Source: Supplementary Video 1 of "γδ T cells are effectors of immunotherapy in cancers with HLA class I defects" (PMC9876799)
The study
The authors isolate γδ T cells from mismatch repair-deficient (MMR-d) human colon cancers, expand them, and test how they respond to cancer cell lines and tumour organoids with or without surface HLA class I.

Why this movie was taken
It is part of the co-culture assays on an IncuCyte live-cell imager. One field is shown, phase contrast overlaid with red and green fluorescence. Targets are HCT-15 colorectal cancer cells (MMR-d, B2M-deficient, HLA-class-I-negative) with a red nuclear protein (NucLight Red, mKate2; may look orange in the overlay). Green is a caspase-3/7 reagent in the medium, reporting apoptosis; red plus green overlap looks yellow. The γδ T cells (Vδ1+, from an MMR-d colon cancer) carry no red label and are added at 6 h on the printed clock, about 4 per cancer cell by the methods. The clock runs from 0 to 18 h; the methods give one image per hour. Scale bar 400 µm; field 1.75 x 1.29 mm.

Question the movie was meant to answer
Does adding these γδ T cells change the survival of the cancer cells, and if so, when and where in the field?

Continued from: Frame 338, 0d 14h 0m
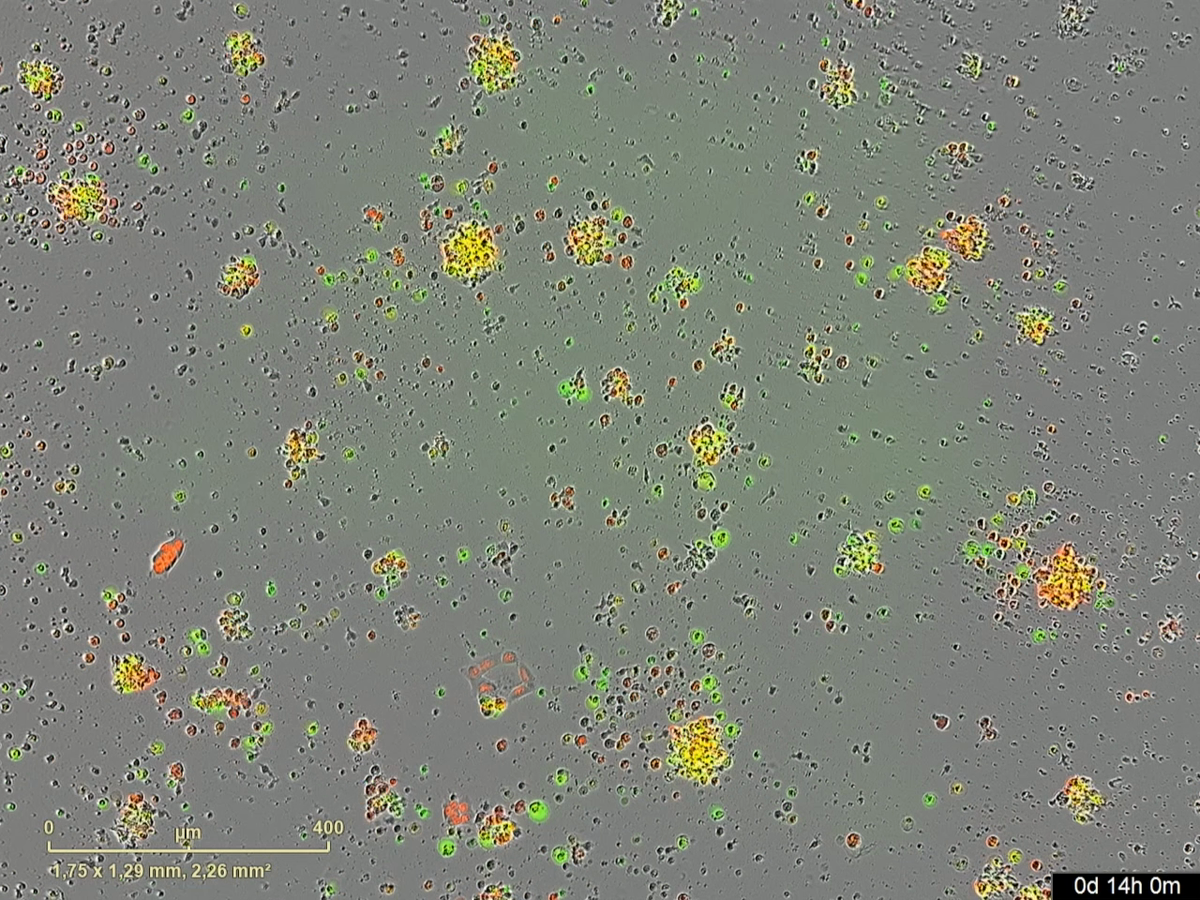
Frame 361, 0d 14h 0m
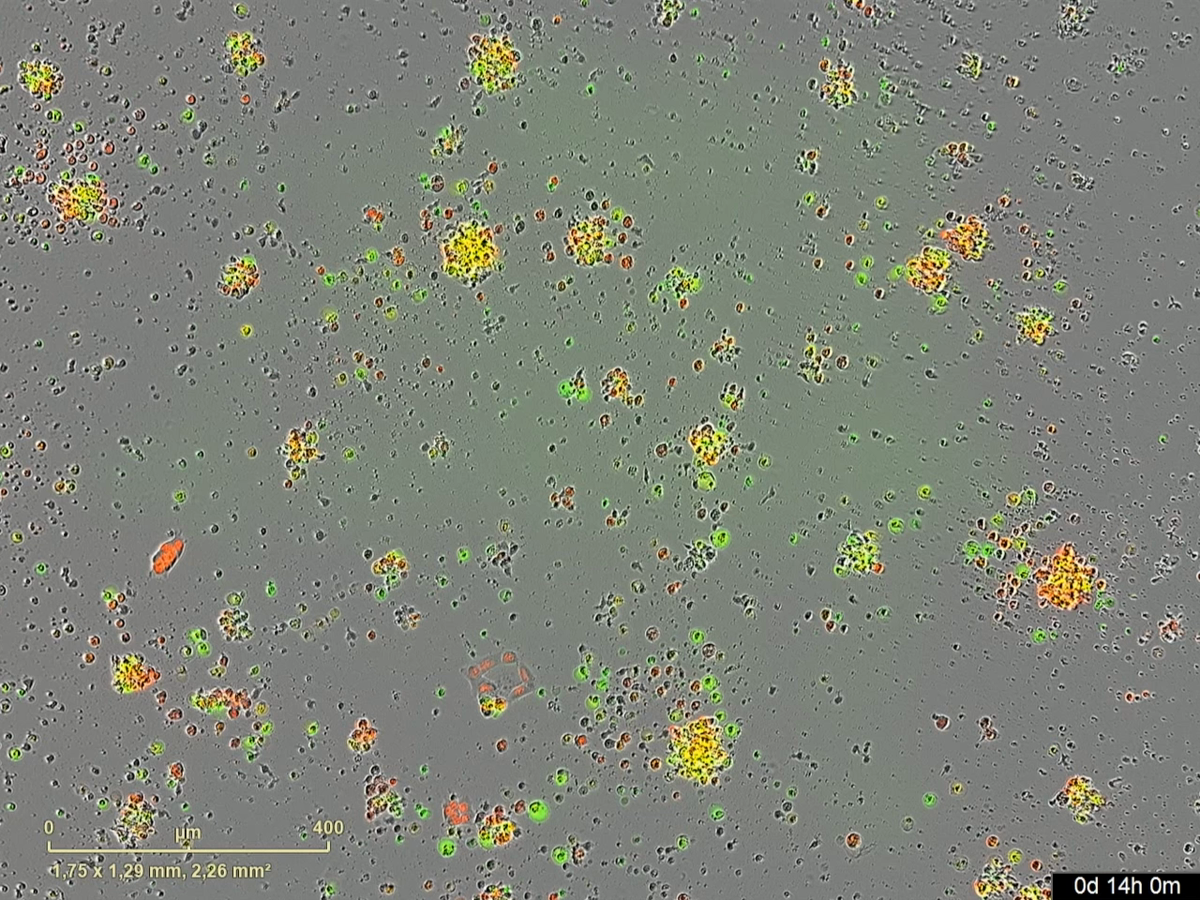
The γδ T cells and HCT-15 cells show no new behaviour here: the clock still reads 14 h and every aggregate, caspase-3/7-positive cell and scattered T cell keeps its place, because the same hourly image is held on screen. No biological time has passed, so the stillness does not mean that killing is complete or that the last adherent cells are resistant.

The state eight hours after T cell addition therefore stands. Most cancer cells sit in loose balls carrying both NucLight Red and caspase-3/7 signal, while the compact far-left group and the upper cells of the ring-like vacuolated group remain attached and caspase-negative. The lower end of that ring has already collapsed and carries caspase signal, so its neighbours are the most informative cells to follow. Loss of the ring from that edge upward would suggest that T cells are working through connected targets, whereas continued spreading would leave weaker recognition or chance escape open.

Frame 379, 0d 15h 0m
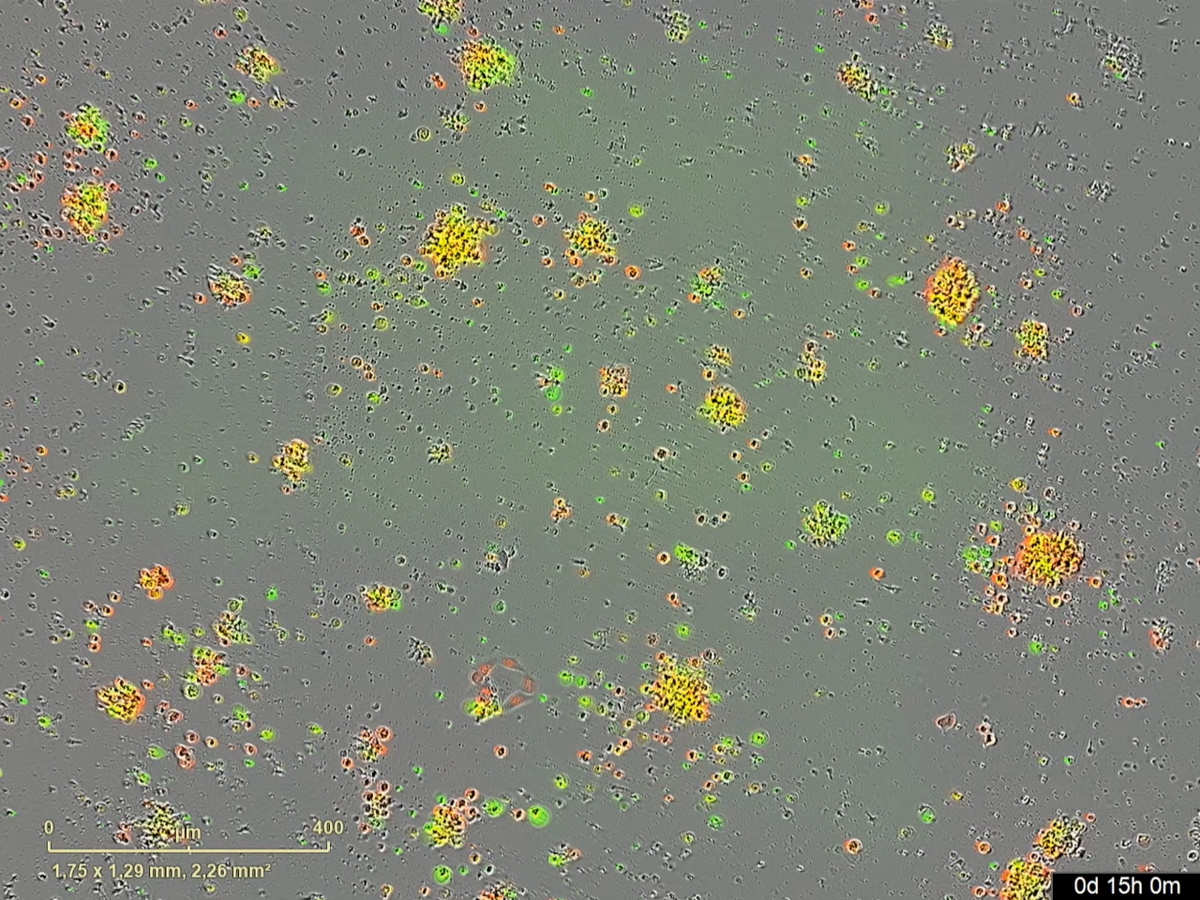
The γδ T cell culture has now claimed one of the last adherent HCT-15 holdouts. The compact far-left group, elongated and caspase-negative at 14 h, has been replaced by a loose, lobed cluster of rounded cells just below its place, several already caspase-3/7-positive beside others that are mainly NucLight Red. Within an hour the group probably lost its adhesion and cell-cell cohesion as individual cells entered apoptosis, so its long survival was delay and not stable resistance, unless the cluster drifted in.

The ring-like group survives in part. Its top and right-hand cells remain spread and caspase-negative, but on the left flank, next to the caspase-positive lower end, one cell has rounded up and its neighbour has compacted, with small unlabelled cells alongside. That fits attack advancing from the dead edge, although rounding alone does not prove it. A small cell at lower right again looks angular, so its rounding at 14 h may have been reversible.

The two balls near the right-hand islands have fused into one carrying both signals, and other aggregates have shifted, so dying cells still cohere while lacking firm anchorage. A focus change makes subtle caspase increases inside these heaps unreliable.

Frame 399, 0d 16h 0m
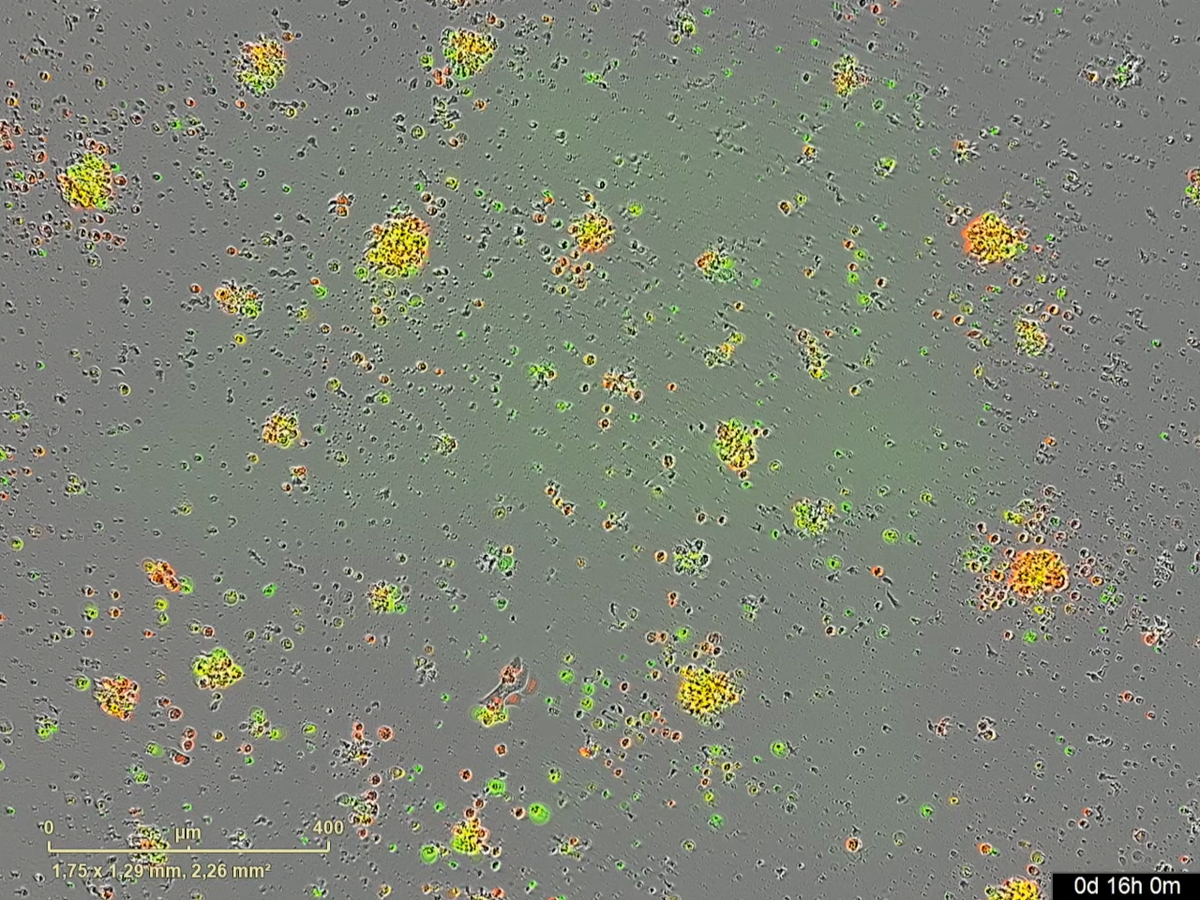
The γδ T cell culture is now breaking the last clear adherent HCT-15 holdout, though not all of it at once. In the ring-like group, the thin central cell and its upper-left neighbours have contracted into a narrow, granular strand anchored at the caspase-3/7-positive lower end, with rounded NucLight Red cells at its top. Two cells on the right-hand side remain flat and caspase-negative. The contracted upper cells show no clear caspase signal, so retraction precedes any visible reporter signal there. T cell attack probably triggers this contraction, but pulling by the dying neighbours or reversible retraction remains possible.

The lobed far-left cluster, the likely remains of the compact group, still carries caspase signal in some cells, and none has re-spread, which supports a lethal hit over harmless rounding. The angular cell at lower right has become a small, irregular cluster, so its recovery was short-lived.

Two left-edge balls appear to have fused, and neighbouring lower-left clusters have gathered into one compact, caspase-positive ball. The heap left of centre has shifted left, and others have drifted, so local counts still cannot measure killing.

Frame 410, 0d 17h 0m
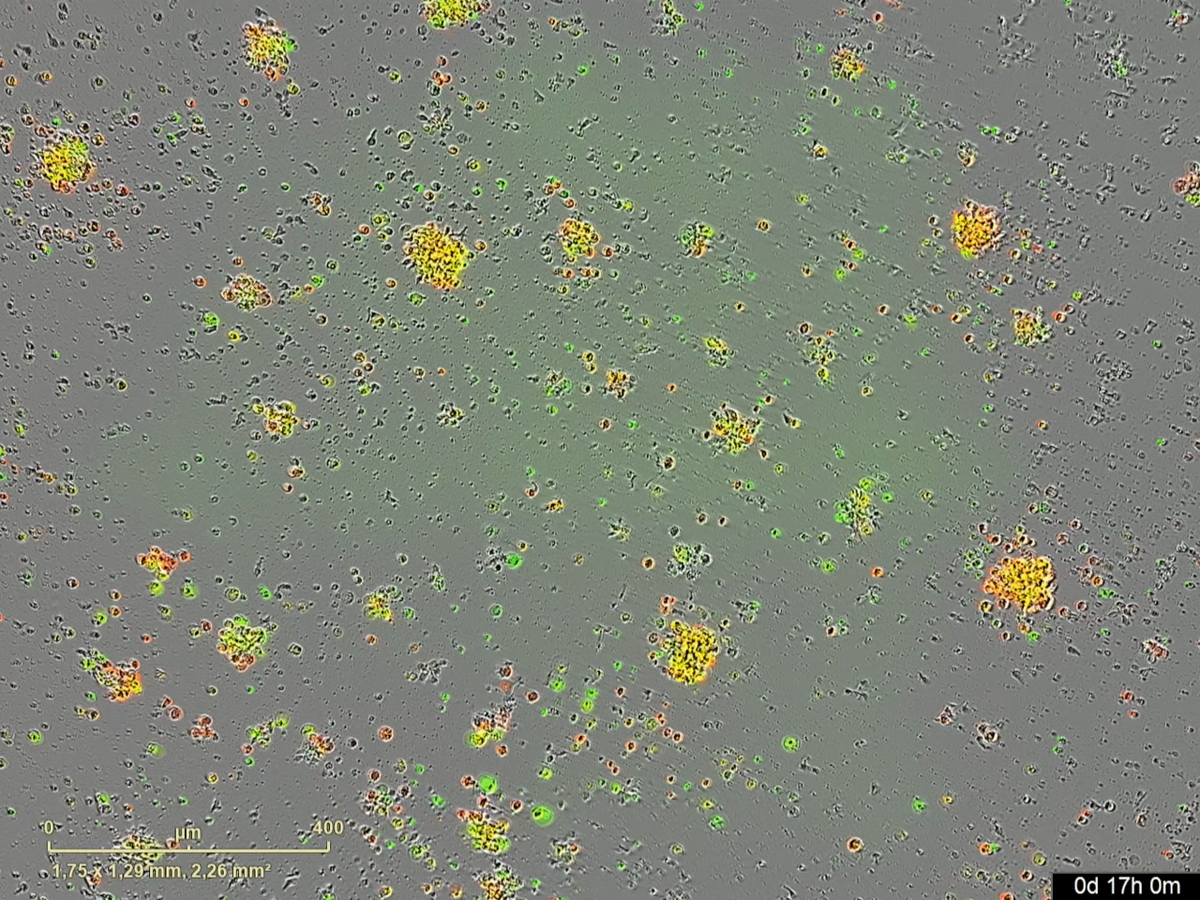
The γδ T cells have now left almost no spread HCT-15 cell in the field, 11 hours after their addition. The last holdout has collapsed: its granular strand is now a short, lobed cluster with rounded NucLight Red cells and caspase-3/7 signal still mainly at its lower end. The two flat right-hand cells are gone from their places. Just above the cluster, one small angular cell with a thin process remains attached and caspase-negative between two rounded cells, and it could be a remnant of the ring. Continued collapse makes reversible retraction less likely and fits T cell attack on late targets. The rounded upper cells are not yet clearly caspase-positive, however, so their death is unproven.

The far-left cluster has opened into distinct rounded bodies, mostly NucLight Red with some mixed signal, suggesting cell-cell adhesion is weakening there. The right-hand clump shows more overlap of both signals, consistent with delayed caspase activation, although movement within the clump could contribute.

Large aggregates moved in different directions while many nearby single cells stayed put. The ball at the lower-right edge has gone, probably by drifting out rather than clearance.

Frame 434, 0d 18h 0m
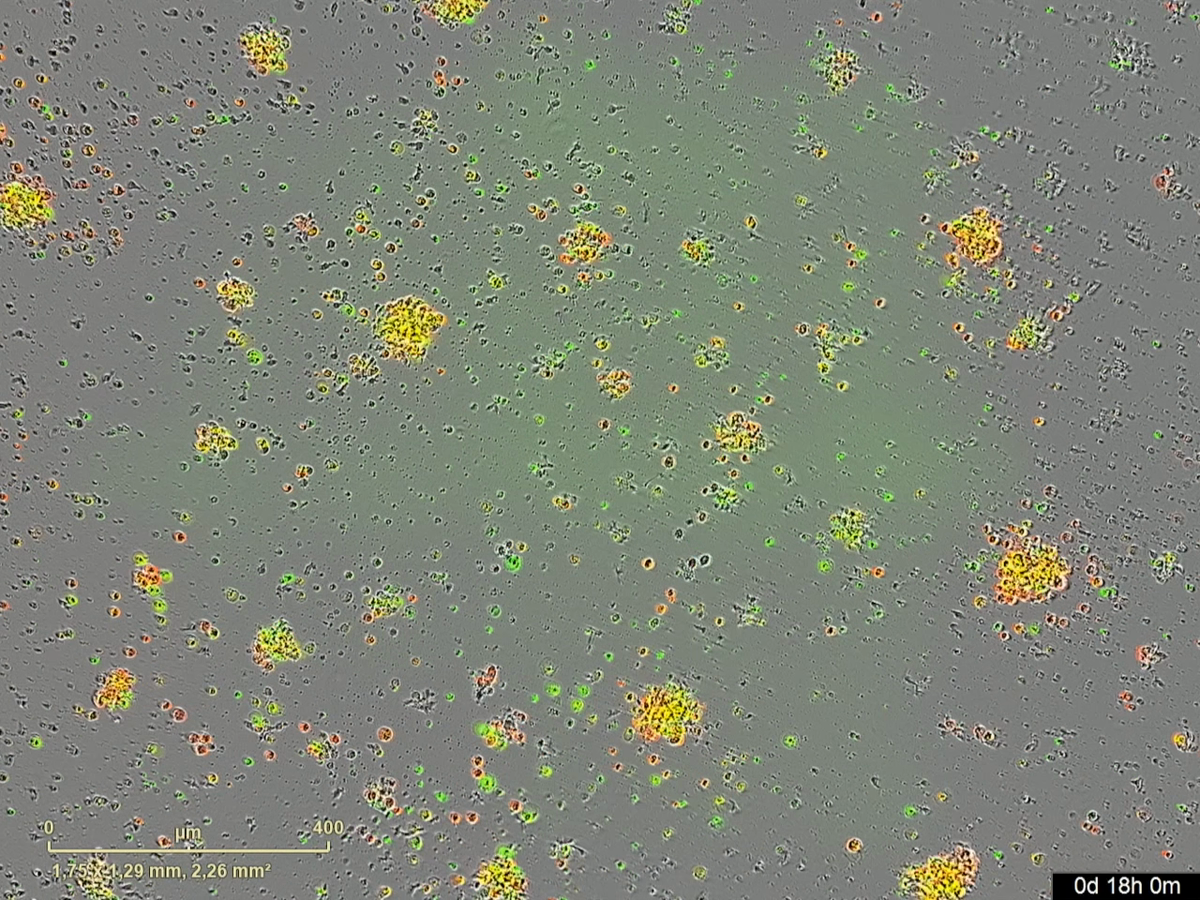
The γδ T cells have now removed the last visibly adherent HCT-15 cell, 12 hours after their addition: the angular cell seen above the last holdout at 17 h is gone, and a lobed NucLight Red group lies there instead, probably that cell and its rounded neighbours drawn together, although drift could contribute. Rounded cells and caspase-3/7-positive aggregates remain. The heap left of centre and the lower central ball have each drifted past single cells that barely moved, and another ball has entered at the lower-right edge, so anchorage is lost.

The lobed group above the holdout's mixed-signal remnant still lacks clear caspase signal, and the right-hand clump keeps a NucLight Red-rich rim, so killing of every cell is unproven.

Overall, cancer cell survival began to collapse within an hour of T cell addition, starting at island edges and isolated cells. Most island cores followed by 8 h, and a few adherent groups only between 14 and 18 h. The targets lack surface HLA class I, so the attack did not depend on it. The receptor and killing route remain unidentified, and this field has no untreated parallel.

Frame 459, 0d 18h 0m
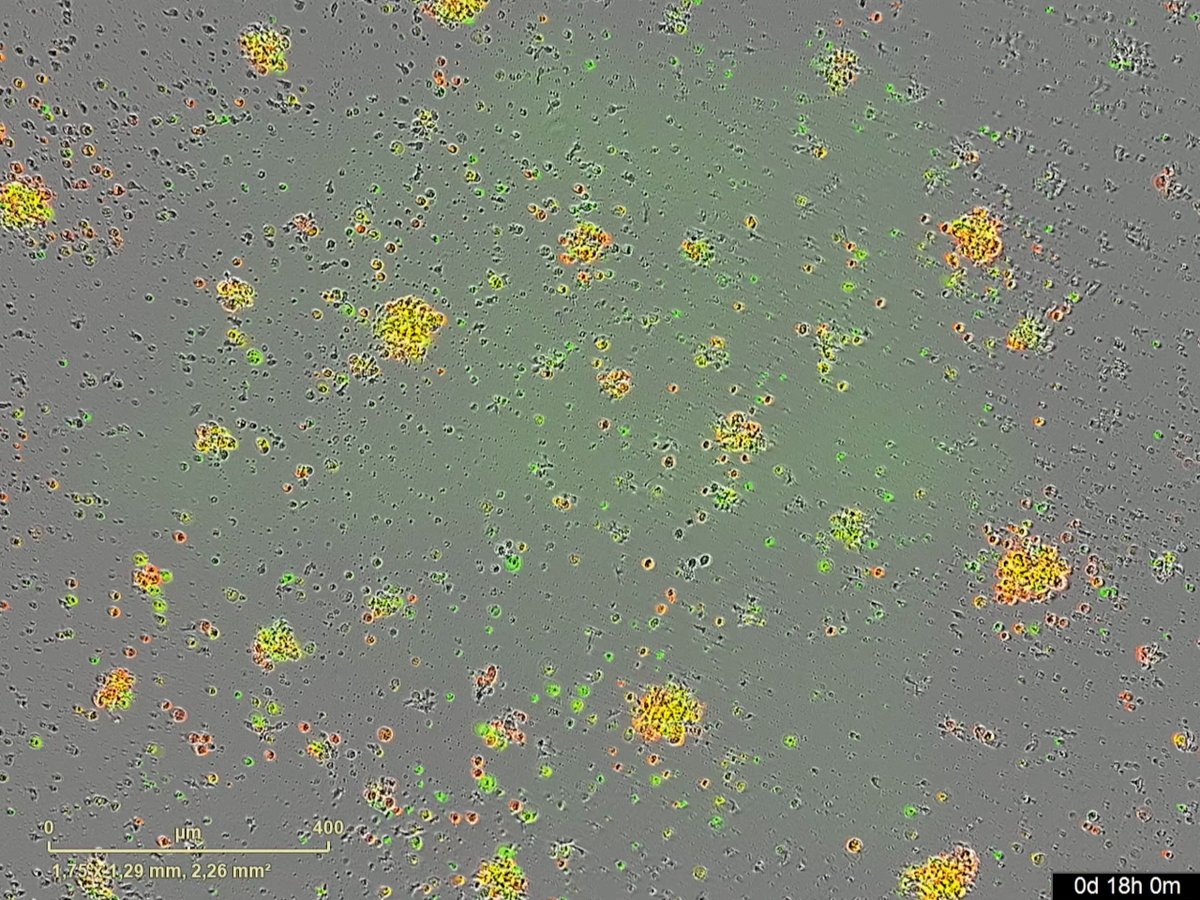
The γδ T cells and HCT-15 cells show no new behaviour here: the clock still reads 18 h and every aggregate, caspase-3/7-positive cell and scattered T cell keeps its place, because the last hourly image is held on screen. No biological time has passed, so the stillness does not show that killing is finished or that the rounded, NucLight Red-bright cells without clear caspase signal have survived.

The state 12 hours after T cell addition therefore stands. These targets lack surface HLA class I, so the attack did not depend on it; whether restoring it would change the killing needs a B2M-positive comparison, which this field cannot provide.

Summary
HCT-15 cells grow as adherent islands that lack surface HLA class I, so conventional CD8 T cells have no peptide-HLA complex to see. γδ T cells can use other receptors. From 0 to 5 h the cancer cells spread, joined neighbouring islands and rounded reversibly; NucLight Red area rose by about a quarter, with one probable spontaneous death and no clear caspase-3/7 signal. After T cell addition at 6 h, island rims and isolated cells rounded, blebbed and became caspase-positive by 7 h. Most island cores followed by 8 h. By 9 h most islands had collapsed into balls, which later drifted and often merged. Two slow clumps became more caspase-positive by 11–12 h, partly by fusing with dying island remains. The last adherent cells and small groups collapsed between 14 and 18 h, and I see no spread cancer cell at 18 h.

The sequence fits contact-dependent killing, probably by perforin and granzymes (degranulation dominates γδ T cell killing in other tumour targets, PMC10533871), followed by caspase cleavage of adhesion and cytoskeletal proteins. The movie does not identify the receptor or killing route.

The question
Yes for the change itself: HCT-15 survival collapses after γδ T cell addition. The 5 h frame shows attached, growing islands without clear caspase-3/7 signal. The share of NucLight Red area overlapping caspase signal is under 1% at 6 h, about a third at 7 h and nearly half at 9 h. Only rare adherent holdouts remain at 14 h. Death begins at island rims and exposed single cells, then reaches cores and late holdouts.

The six-hour baseline supports T cell causation, but this movie has no parallel field without T cells or with mock addition. The paper's second movie helps: HCT-15 islands given PD-1– Vδ2+ γδ T cells stay largely attached and caspase-negative for 12 h, while PD-1+ Vδ1+ cells again cause widespread caspase activation. Adding cells is therefore not enough to kill. Some rounded NucLight Red cells lack clear caspase signal, so complete killing is unproven, and drift, merging and detachment prevent exact local counts.

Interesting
First, dying islands lose their substrate grip but stay cohesive, and the two heaps left of centre merge by 13 h. Cell-cell adhesion may outlast focal adhesions, or T cells may bridge targets. I am confident of the cohesion, not its cause. Labelled T cells with live E-cadherin and paxillin reporters would separate these.

Second, the ring-like group spreads after T cell addition and lasts for hours, then goes piece by piece. Its flat lower cells become a caspase-positive heap between 13 and 14 h, its left flank and centre contract at 15–16 h before showing clear caspase signal, and two right-hand cells are still flat at 16 h. Chance escape, weak ligand expression, attack advancing from dead neighbours or caspase-independent injury could explain this. Confidence is low with so few cells. Frequent imaging of labelled T cells, and rechallenge of sorted holdouts, would test it.

Third, some caspase-positive cells at 8–9 h balloon and show little NucLight Red. This suggests membrane failure through secondary necrosis or, more speculatively, gasdermin E pyroptosis. Confidence is moderate for swelling and low for mechanism, because some of these cells were dim beforehand. Impermeant dye, LDH release and GSDME knockout would test it.

